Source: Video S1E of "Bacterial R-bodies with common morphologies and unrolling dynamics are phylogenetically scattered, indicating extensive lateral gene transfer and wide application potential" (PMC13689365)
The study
R-bodies are large protein inclusion bodies of gram-negative bacteria, each a ribbon rolled into a spiral, which can change shape when their chemical environment changes. The authors isolate R-bodies from several species and compare their form, their genes and their response to acid, alkali or detergent.

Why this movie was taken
It belongs to a set comparing R-body responses across species; this one is Pseudomonas chlororaphis (strain DSM 50083), with acid as the trigger. R-bodies were isolated from agar-plate cultures by cell lysis and detergent, so no living cells are the subject. The sample lay between cover slips, and an equal volume of 1 M HCl was added to it. Single panel, phase-contrast light microscopy (40x oil objective), greyscale, no fluorescent marker. The paper does not say which individual objects in the field are R-bodies. Videos in the study were recorded at 60 or 120 frames per second; the rate for this file and its playback speed are not stated, and no clock is printed. Scale bar 10 µm.

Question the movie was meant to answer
What, if anything, do isolated R-bodies of this species do after acid is added, and with what time course?

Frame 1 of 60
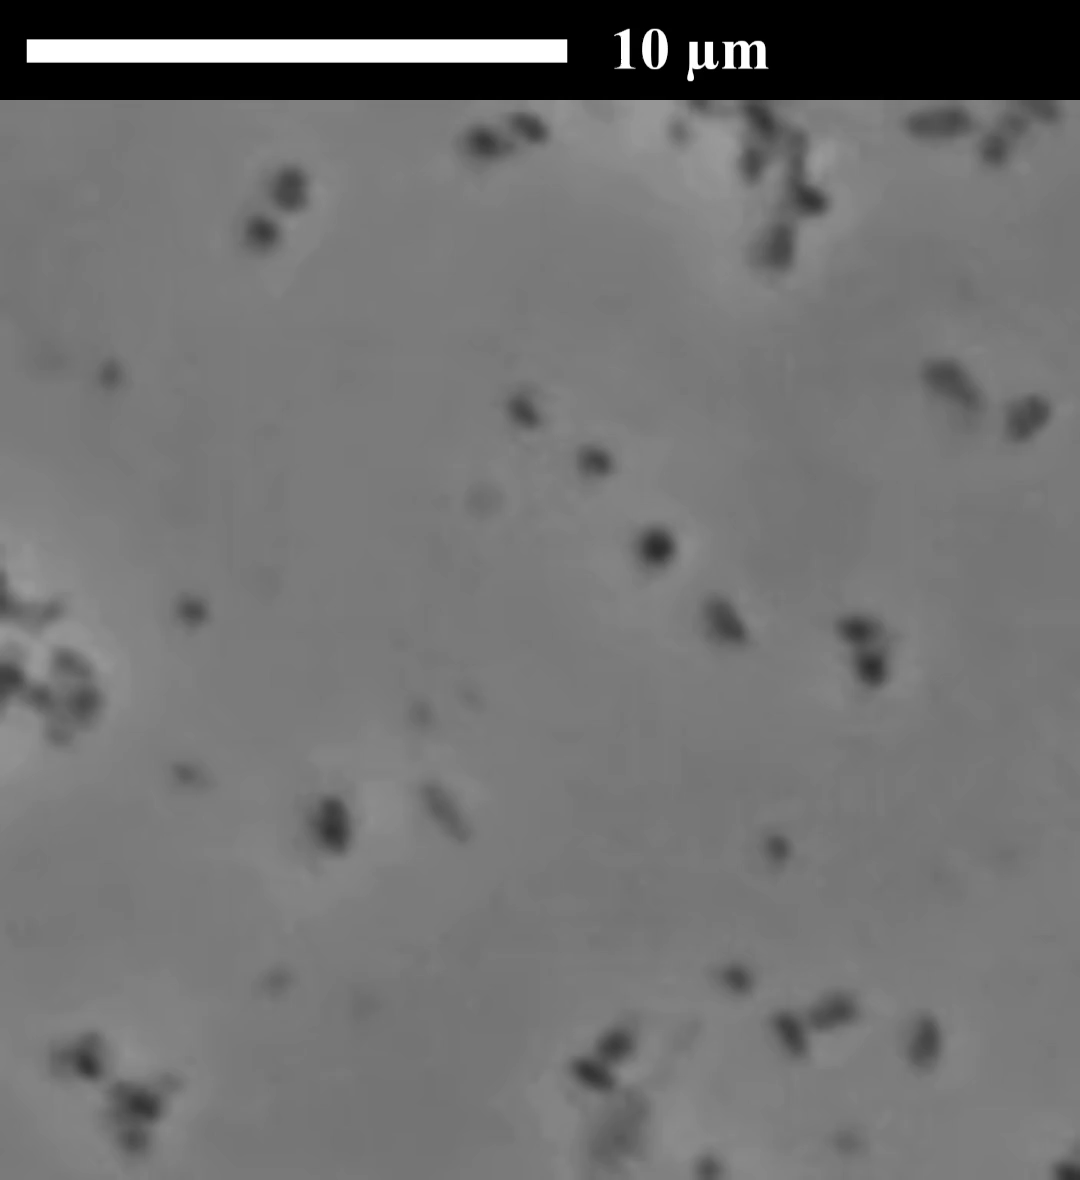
R-bodies are protein springs. Small Reb proteins assemble inside a bacterium into a long ribbon, which winds on itself into a hollow cylinder. In the best-studied R-bodies, from *Caedibacter* endosymbionts of *Paramecium*, a drop in pH makes the coil telescope into a tube many times its resting length within a fraction of a second. The energy comes from a conformational change already stored in the protein lattice, so neither ATP nor a living cell is needed. In *Caedibacter* the acid of the host's food vacuole supplies the trigger, and extension can rupture the bacterium and vacuole membrane. What the *Pseudomonas chlororaphis* version does is the open question here, and HCl tests it directly on isolated particles.

The preparation currently looks compact: mostly dense, phase-dark bodies about 0.5 to 1 µm across, single, paired or clumped, with no long tubes or ribbons. That size suits coiled R-bodies, with round outlines perhaps seen end-on and short rods from the side, but cell remnants or debris could look similar, and paler bodies may simply lie out of focus. Sticking after lysis and detergent probably explains the clumps. Whether acid has already reached this field cannot be told from one frame.

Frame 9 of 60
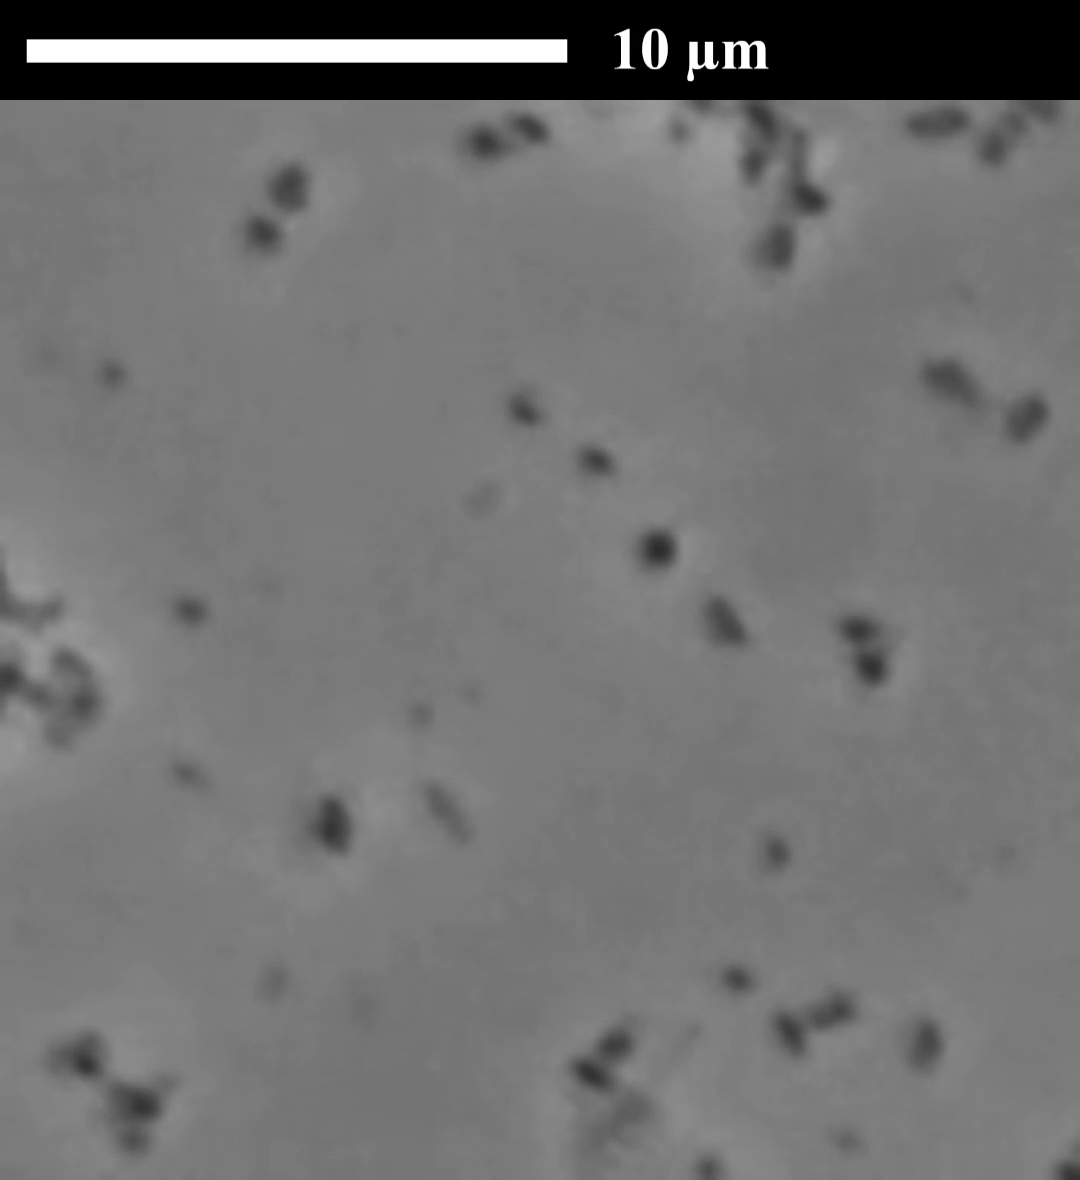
The R-body candidates have not fired: every dense body keeps its compact outline, and no tube or ribbon has grown from any of them. If these are coiled R-bodies, their lattice is still in its contracted state, either because acid has not yet reached this field or because this species does not respond to it as quickly as *Caedibacter* R-bodies do. The frames cannot separate these two, since nothing drifts together as it would in a stream of incoming acid.

The row of single bodies, the pairs and the clumps hold their places, while a few small or pale particles shift by less than a tenth of a micrometre or blur slightly, probably through Brownian jiggling and tilting. Free particles this small should wander further even in a tenth of a second, so most are probably stuck to the glass, although the unknown frame rate leaves that open. Adhesion at one point would not necessarily stop a coil from extending.

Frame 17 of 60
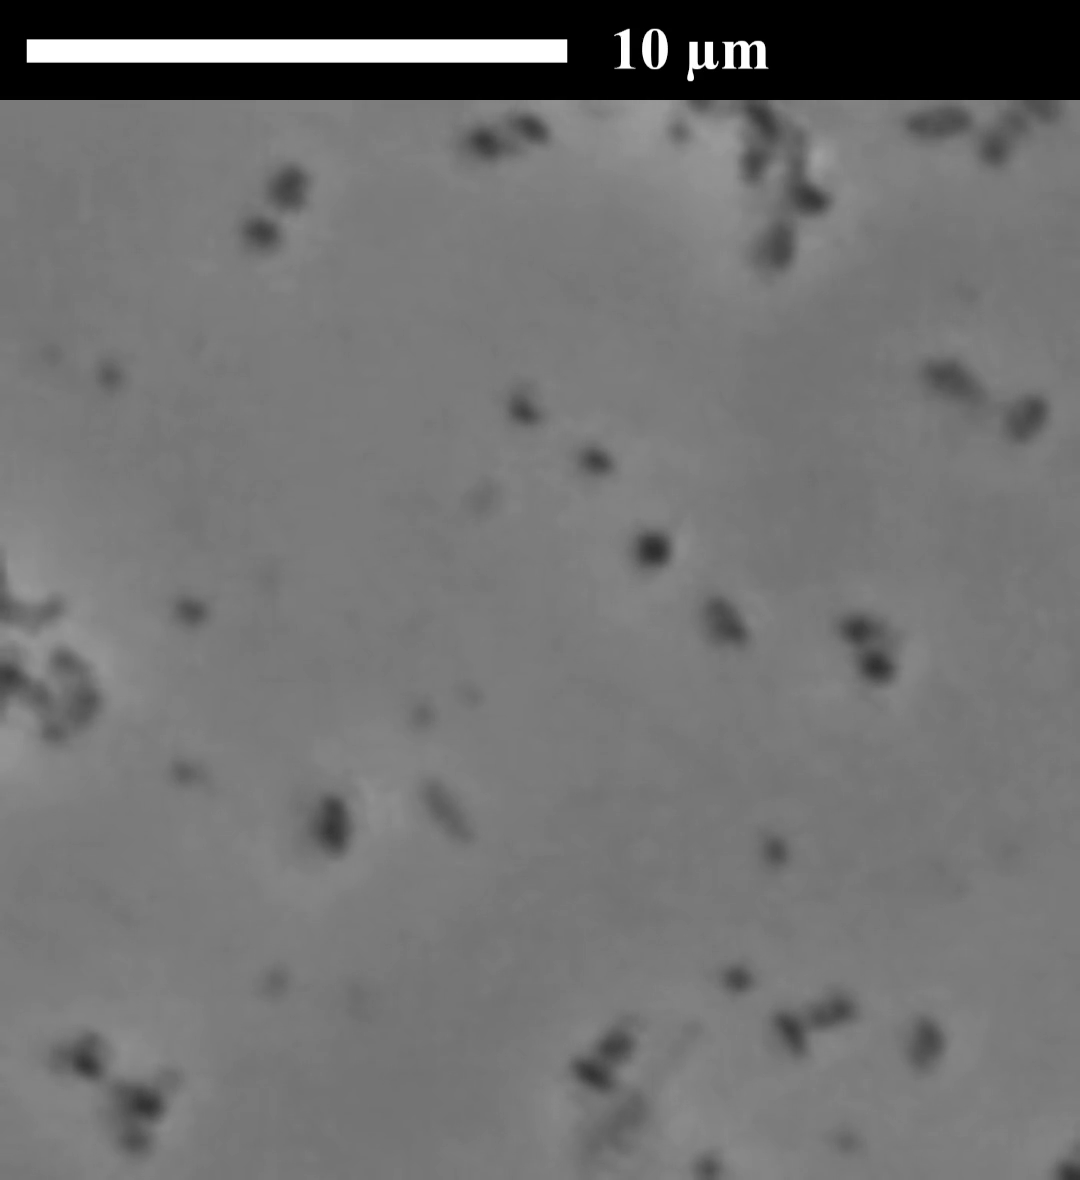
The R-body candidates still look unextended: none has lengthened visibly, unrolled or lost its dense outline, so if acid is already here it has not yet released the contracted lattice in any body that can be followed.

What little motion there is comes as small single steps. The lower member of the nearby pair shifts about 0.1 µm within two frames, early in this interval, and then stays at its new place against its partner. The round, dense body in the diagonal row slips by less than 0.1 µm, to one side of the row, only in the newest frame, while its neighbours stay put. Stage drift or incoming fluid would carry neighbours together, so these two are probably loosely attached, to the glass or to a sticky partner, and slip under thermal jostling. Thermal wobble would normally swing back as well, and the pair member has not, so a first small slip of the coil cannot be excluded, although neither body changes length. Either way, these two dense bodies are not rigidly fixed.

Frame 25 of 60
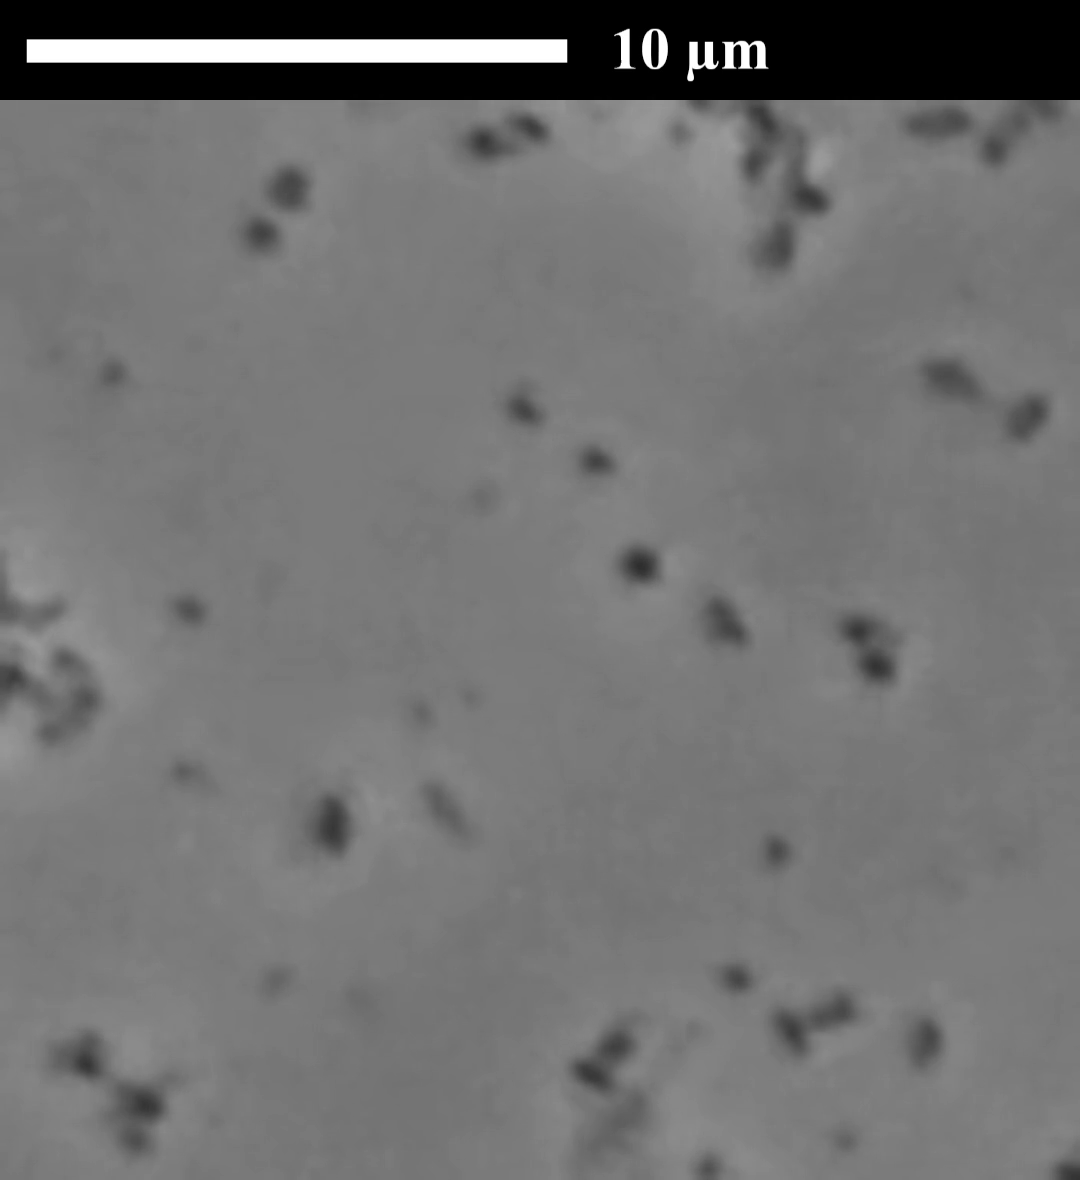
The R-body candidates remain contracted in outline, and the one clear event is a dense body relocating whole. The round body in the diagonal row holds its place at first, then moves about 0.35 µm within a few frames and stops. It slips out sideways from the row, continuing the direction of its earlier small step, and its distance to the rod-shaped body next in line stays at about 1.9 µm. Its outline becomes slightly less round on the way but stays compact, so no tube can be recognised yet.

Two readings fit this stop-and-go movement. The body may stick weakly to the glass, come loose, be carried by thermal motion and catch again. Or the coil may have begun to slip, pushing the dense remainder away from a stuck end; the repeated direction fits this, and a slight darkening on the side it came from would too, but it is too weak to call a strand. The neighbours, including the pair, barely move, which argues against a passing acid front, though whether acid has reached this body remains unknown. Its ability to move at least means that firm adhesion is unlikely to be what keeps it compact.

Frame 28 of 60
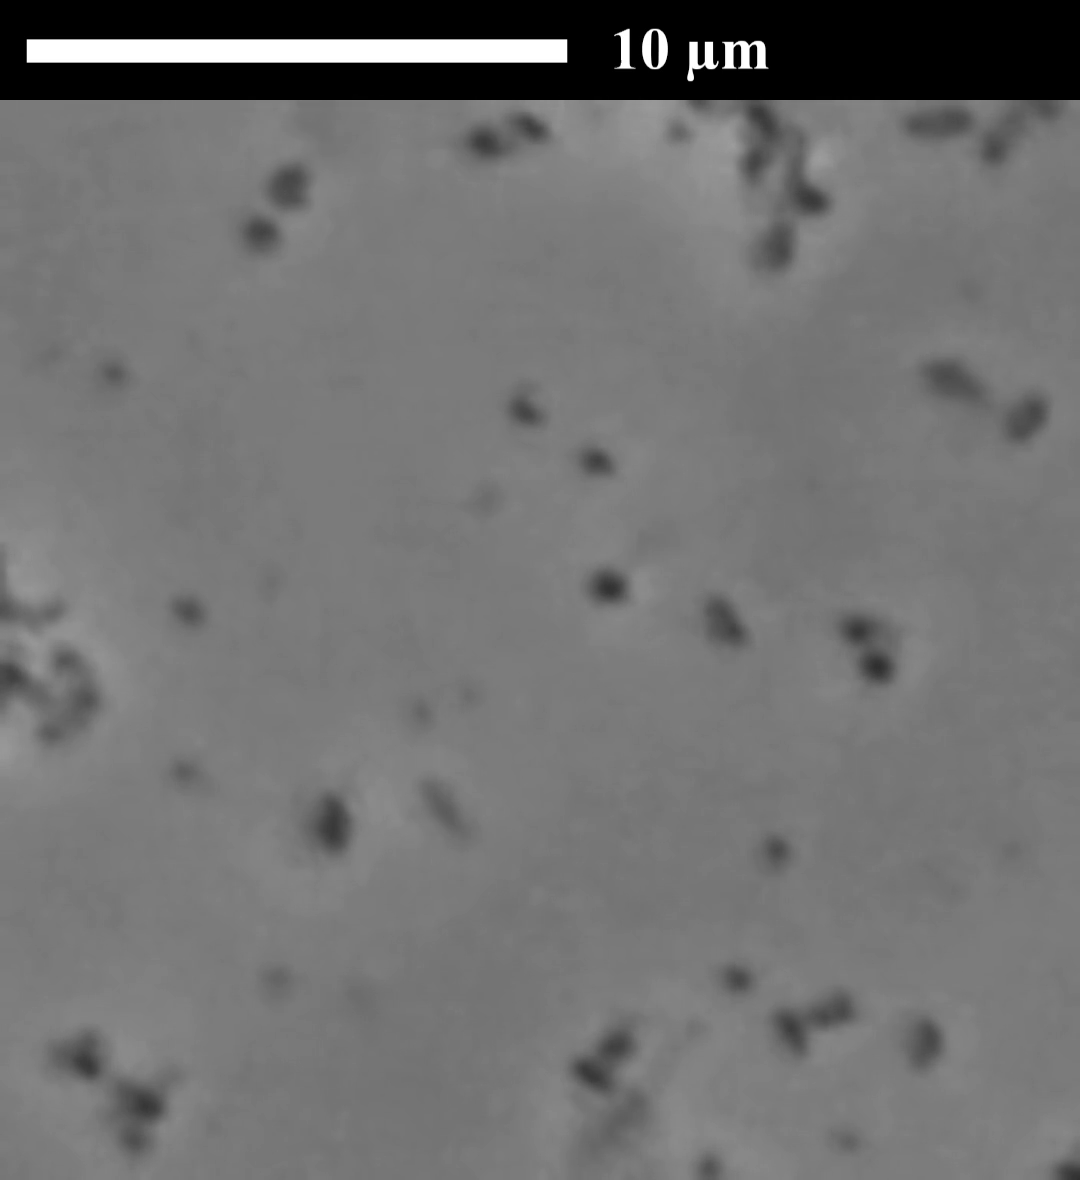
The R-body in the diagonal row has probably begun to unroll. Its dense body jumps about 0.6 µm further along the line of its previous moves, and now lies about 1.1 µm from where it started. A very faint, thin strand about 1 µm long now trails behind it, reaching back to the place it first occupied. The strand is near the limit of what the image shows, and changes in the bright phase halo could imitate part of it, but halo alone should not make a line on one side only.

The simplest reading is that one end of the ribbon stays attached where the body first lay, while a partial extension pushes the still-coiled remainder away. The study's *Caedimonas varicaedens* recording shows the same form more clearly, with a strand growing from a dense body that recoils to the other side. The pale two-lobed shape one frame earlier matches the old and new positions merged into one frame, so it is not itself a coil opening.

Three moves in one direction make thermal sticking and release, which I favoured before, less likely, though a local push remains possible. If this is unrolling, acid has probably arrived here; the neighbours stay compact and still.

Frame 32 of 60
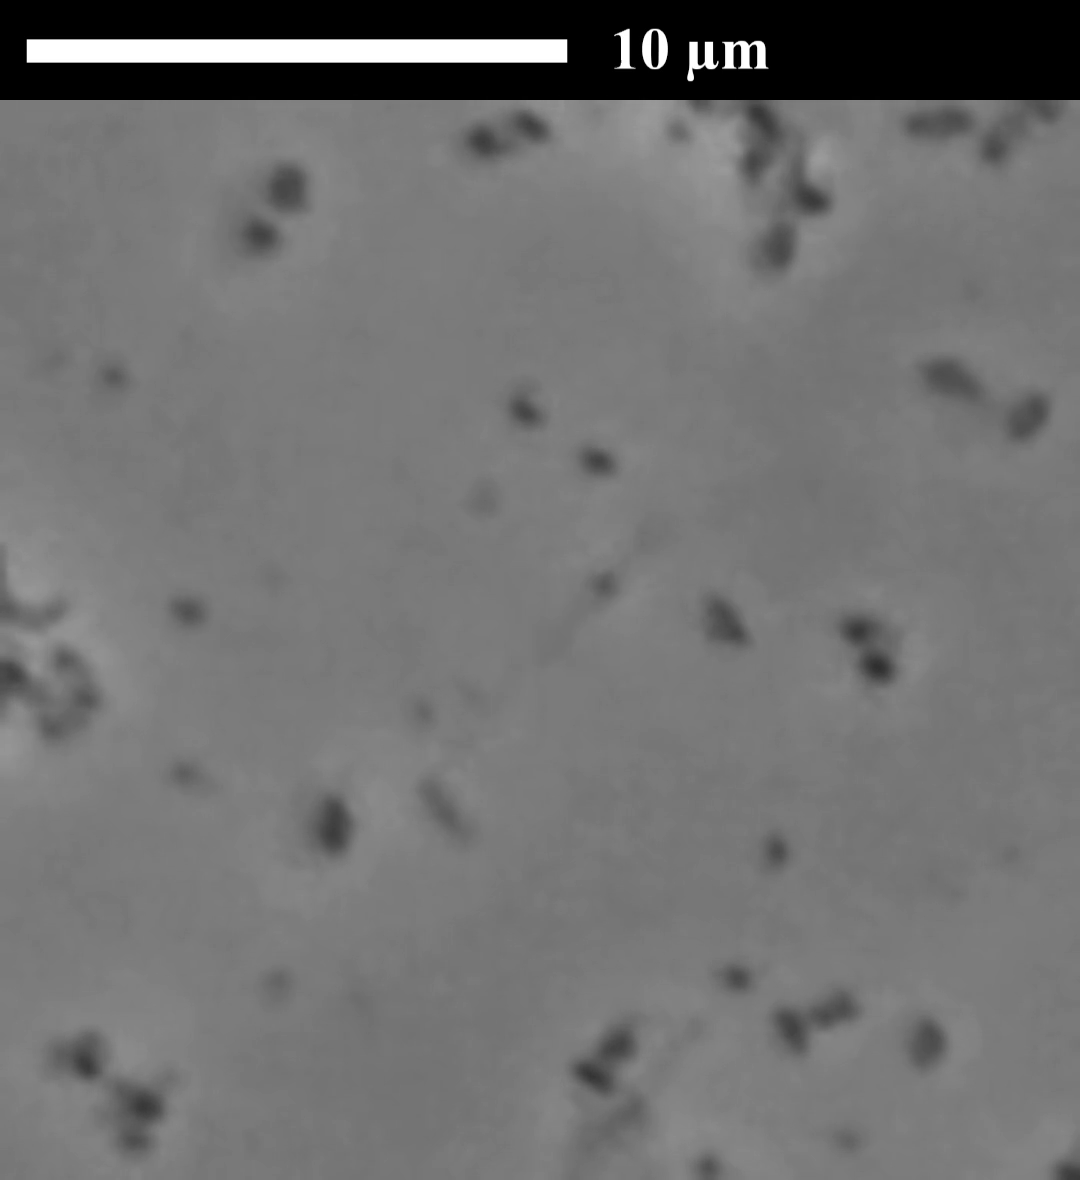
The R-body in the diagonal row now converts its remaining coil: the dense body, still present one frame earlier, all but disappears as a long, faint strand runs out on its far side. The ribbon has probably telescoped or unwound as acid switched its protein lattice to the extended state. The same protein spread over a longer, thinner structure would delay light less, which explains the lost contrast. Simple defocus would not draw out so narrow a line.

About 3 µm of the strand is easy to follow, and a weaker trace on the same line already reaches toward the pale rod. The dark spot partway along lies where the dense body was in the last frame, so it is most likely a blended trace of that body. The arm behind it is the short strand seen since the last jump, and the new arm prolongs it in a straight line. The earlier moves therefore look like partial steps of one extension, whose last and largest part falls within about one frame interval.

Acid has therefore probably reached this body. Its neighbours stay compact: they may have a higher threshold, fire later by chance, or not be R-bodies.

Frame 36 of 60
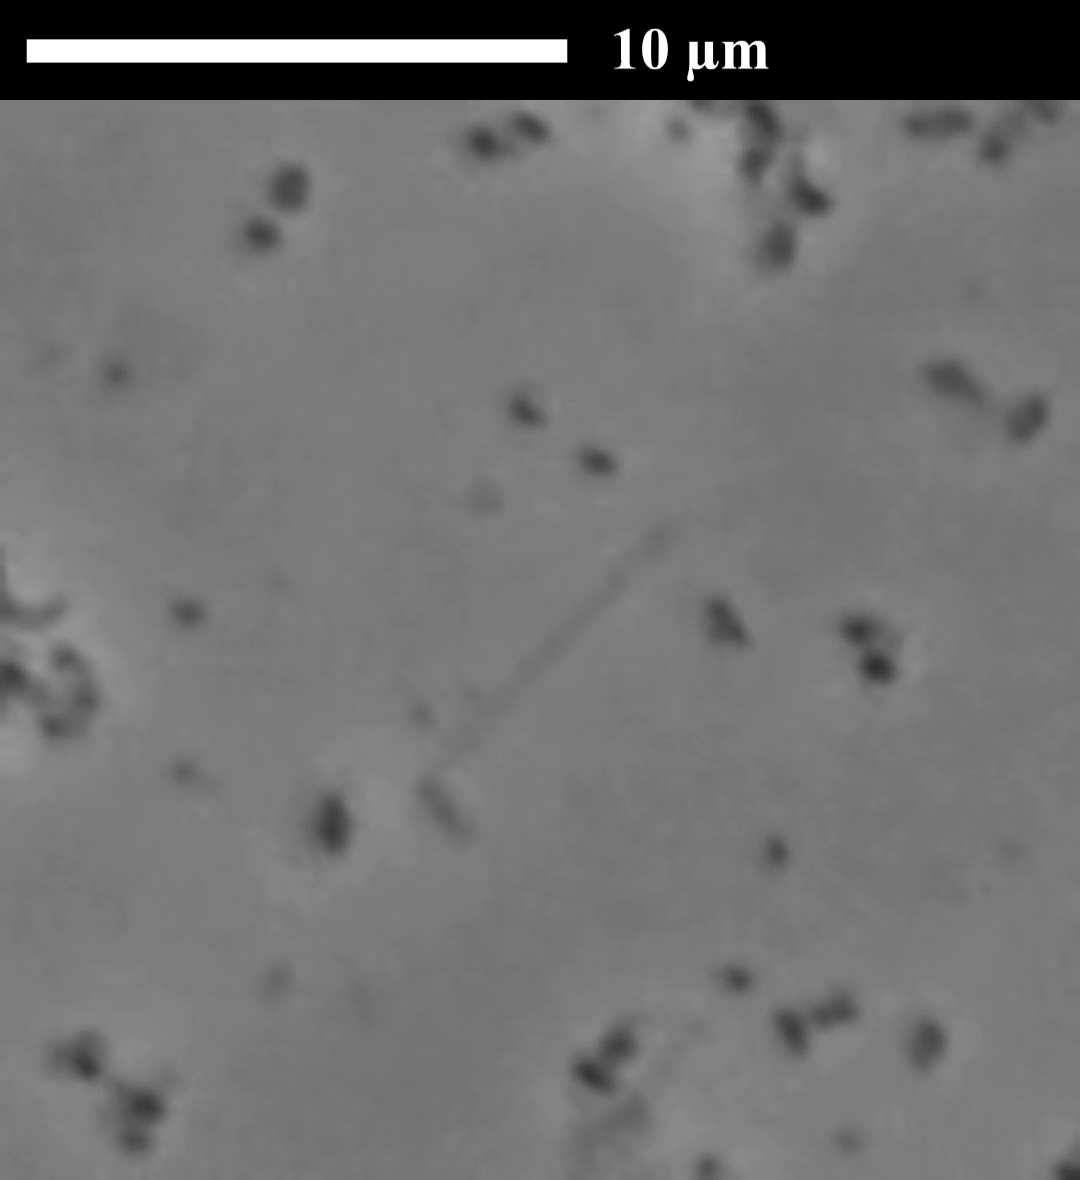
The R-body has completed its extension and now holds as a straight, slender tube. One frame after the partial strand it is already 6 to 6.5 µm long, roughly ten times the compact body's width, and for the next three frames it neither lengthens nor recoils, though it becomes somewhat darker. That is close to the R-bodies of a relative, *Pseudomonas aeruginosa* PA14, which measure about 0.45 µm coiled and 5.5 µm extended (PMC8322103). In one type of *Caedibacter* R-body, unrolled below pH 6.5, the ribbon rerolls only when the pH is raised again (PMC3583457), so holding straight is what continued acidity would predict.

The dark spot is gone, as expected if it was a blended trace of the unfired remainder. This last step took at most two frame intervals. The tube's rear end lies where the earlier short strand began, and its front end reaches a pale rod, so the ribbon grew forward from a fixed rear end.

Single neighbouring bodies remain compact. In the crowded upper clump a dark link fades over these frames, but no tube emerges, so rearrangement or tilting is as likely as firing. A short faint line by the lowest clump has been there since the start and shows no event. A blurred smudge drifting past the upper pair is probably an out-of-focus particle.

